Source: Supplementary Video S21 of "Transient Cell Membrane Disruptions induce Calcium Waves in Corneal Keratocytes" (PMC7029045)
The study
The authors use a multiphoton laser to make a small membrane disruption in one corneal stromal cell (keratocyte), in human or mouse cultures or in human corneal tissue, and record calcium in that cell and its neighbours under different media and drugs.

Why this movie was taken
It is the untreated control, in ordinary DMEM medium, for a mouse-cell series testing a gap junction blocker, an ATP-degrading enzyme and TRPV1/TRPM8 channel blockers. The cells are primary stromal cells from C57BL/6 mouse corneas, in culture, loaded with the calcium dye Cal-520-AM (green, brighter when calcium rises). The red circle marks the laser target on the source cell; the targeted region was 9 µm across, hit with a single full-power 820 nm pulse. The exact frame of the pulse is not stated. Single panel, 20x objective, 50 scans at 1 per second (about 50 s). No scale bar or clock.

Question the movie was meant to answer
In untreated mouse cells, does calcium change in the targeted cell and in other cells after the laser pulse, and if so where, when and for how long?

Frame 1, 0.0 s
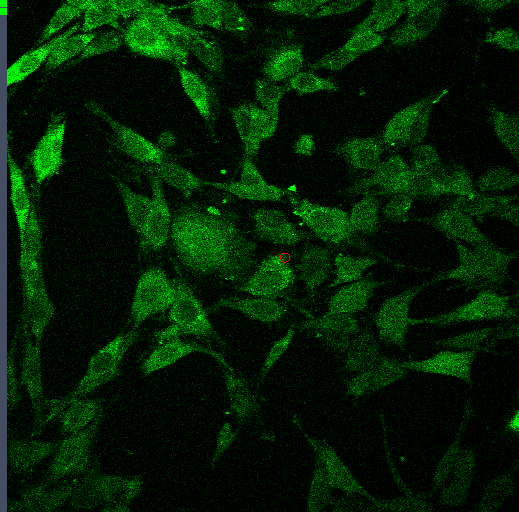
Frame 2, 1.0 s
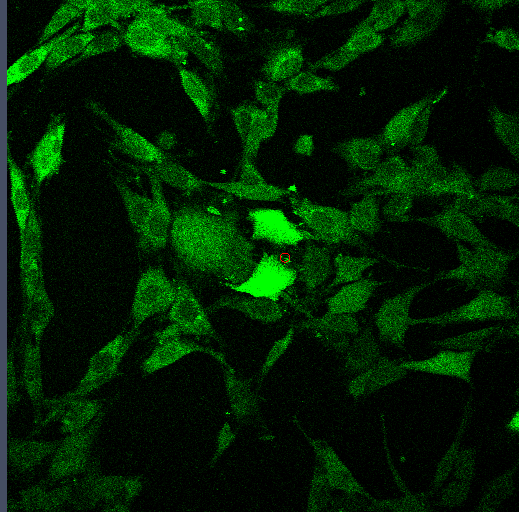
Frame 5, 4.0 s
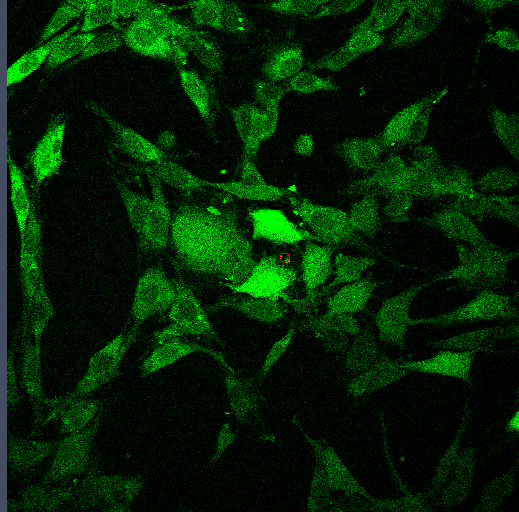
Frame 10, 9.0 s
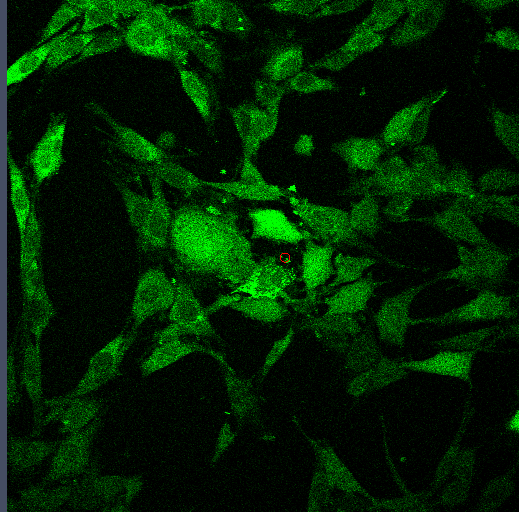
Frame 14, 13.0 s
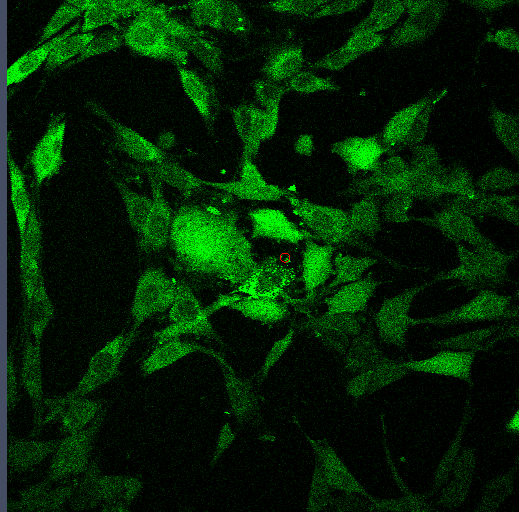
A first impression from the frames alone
One neighbour saturates in the same scan as the wounded cell, while a comparably close neighbour lags by 2 to 4 s. In the frames, the second cell goes from dim to saturated between 0 and 1 s together with the target. The flank neighbour rises only at about 2 to 4 s and never saturates. The second cell keeps a smooth signal and recovers without grains, so it does not look like another leaking cell. Free ATP should reach both cells at similar times. The two-speed response therefore suggests a privileged link to one neighbour: an open gap junction, an unseen shared process, or a sublethal hit that resealed. Which of these acted is my inference. A sublethal hit that reseals beside a lethal one would itself be a useful internal comparison of repair.

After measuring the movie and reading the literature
Laser aimed at one cell may wound others
When a laser was aimed at one mouse corneal cell, a second cell across a gap filled with calcium in the very next scan while another cell at a similar distance took about three scans longer; such fast second cells also appear in four related movies, including with a gap junction blocker or an ATP-destroying enzyme, so the pulse may often hurt more than one cell, though no test here proves it.

First, what could not be tested: there is no membrane-integrity dye, no sub-second imaging and no check that the junction blocker worked. The cause is therefore inferred throughout.

The observation is correct. In untreated mouse stromal cells (S21) the cell above the gap rises from 65 to 234 grey levels in the first scan after the pulse, together with the target, while the flank cell reaches half of its rise three scans later and does not saturate as a whole. Drift, repeated frames and spill-over light are excluded. Clipping hides the order of events within that scan.

A fast second cell is common: 5 of 5 calcium-containing mouse movies, including one with the gap junction blocker and one with the ATP-degrading enzyme. The slow, comparably close responder is seen in S21 only. In the other movies nearly all sampled close cells are fast.

The reader offered a gap junction, an unseen process, or a sublethal hit. I favour a hit at about 50%. In S22 a cell beside the circle loses its margin in the pulse interval (36 to 9), saturates, and stays smooth and bright, so a smooth look does not argue against a hit. Signal loss out to 18 px, against a circle radius of 5 px, is clear in 2 of 6 movies. In S21 the fast cell is the one nearest the beam and the farthest of three from the target body, but it beats the flank by only 3 px.

Several measurements go against this. S21, S6 and S7 show no near loss above noise. Fast partners in S26 and S6 began 23-24 px from the circle, beyond the loss seen anywhere, and two more distant S25 cells rose twofold at once. The second cell's margin in S21 recedes gradually, as contraction might make it, and the flank's margin also dims. Stretch without a tear and coupling (about 20% each) stay open.

The paper does not report this. It counts every other cell rising by 50% as a neighbour, gives no latencies, says in Fig. 1 that other cells were not wounded, and shows S21 only at a late time. Nearest known is PMC8476025: around pulsed-laser wounds in fly epithelium, first-frame calcium marks membranes torn by the bubble, and some of those cells survive. What is left is a new case in a mouse stromal culture assay, and a caution: first-scan responders should not be assumed to be signalled neighbours until a dye test is done.

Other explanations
1. Gap junction link (about 20%). For: Cx43 at mouse cell contacts (Fig. 6b); 18a-GA cuts mouse curve area to 39% (Fig. 8c); coupled first rings known elsewhere; fast cells lying 23-34 px from the beam fit spread from cell to cell. Against: S25 under 18a-GA has a 5.5-fold fast partner (block not verified); in S21 cells 5 and 11 px from the target body are slow while the fast one is 19 px away with no visible bridge before the pulse.
2. Mechanical stimulation without tearing (about 20%). For: same speed, no touching of the beam needed, contraction follows. Against: nothing here separates it from a brief tear; the slow flank at nearly the same distance needs cell differences.
3. Local ATP or another factor plus different cell sensitivity (about 7%). For: cells vary; flank and second cell differ by only 3 px in distance. Against: S26 with apyrase keeps fast partners; mouse data are apyrase-insensitive.
4. Target and partner one cell or bridged (about 2%). Against: separate outlines, opposite fates.
5. Imaging artefact (about 1%). Against: no repeated frames, drift or spill-over. Saturation does hide order within frame 2.

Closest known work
Nearest, PMC8476025 (opened, passages): pulsed-laser wounds in fly epithelium. Same: first-frame calcium in cells around the target, slower spread beyond, some damaged cells survive; attributed to cavitation bubble tears. Differs: in vivo epithelium, larger wounds, different laser. Left as new: fast second cells in a mouse stromal culture assay presented as wounding one cell, still present under 18a-GA and apyrase (one movie each).
PMC5640625 (opened, passages): astrocytes, fast proximal gap junction and slow distal ATP waves; mechanical stimulus, blocked by gap junction inhibitors.
PMC13738708 (opened, short preprint record): endothelium, laser injury, distinct first ring blocked by carbenoxolone; a ring, not one of several close cells.
PMC11023258 (opened, passages): same laboratory, corneal epithelium; says no other cells were wounded; no gap junction effect on spread.
PMC3629559 (abstract only): fly embryo, instantaneous flash then gap junction spread.
PMC7895973 (abstract only): peak calcium marks hole closure after laser damage.

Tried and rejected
Within-frame front from scan rows in frame 2: none. Near against far half of the second cell: near half slightly dimmer and earlier to fall, fits margin thinning, does not locate entry. Pre-pulse process under the circle: gap pixels 13-17 against background 7-16, undecided; the gap brightens to 21-47 near the second cell in frame 2, a faint extension or halo. Instant signal loss in S21: not above far-field noise. 'Only cells touching the beam are fast': rejected, fast partners with edges at 23-24 px in S26 and S6. 'Only the second cell recedes': not safe, the flank margin also dims. Edge measurement failed for cells joined by continuous signal to the circle, including the S25 smooth partner. S7 as negative control: too sparse.

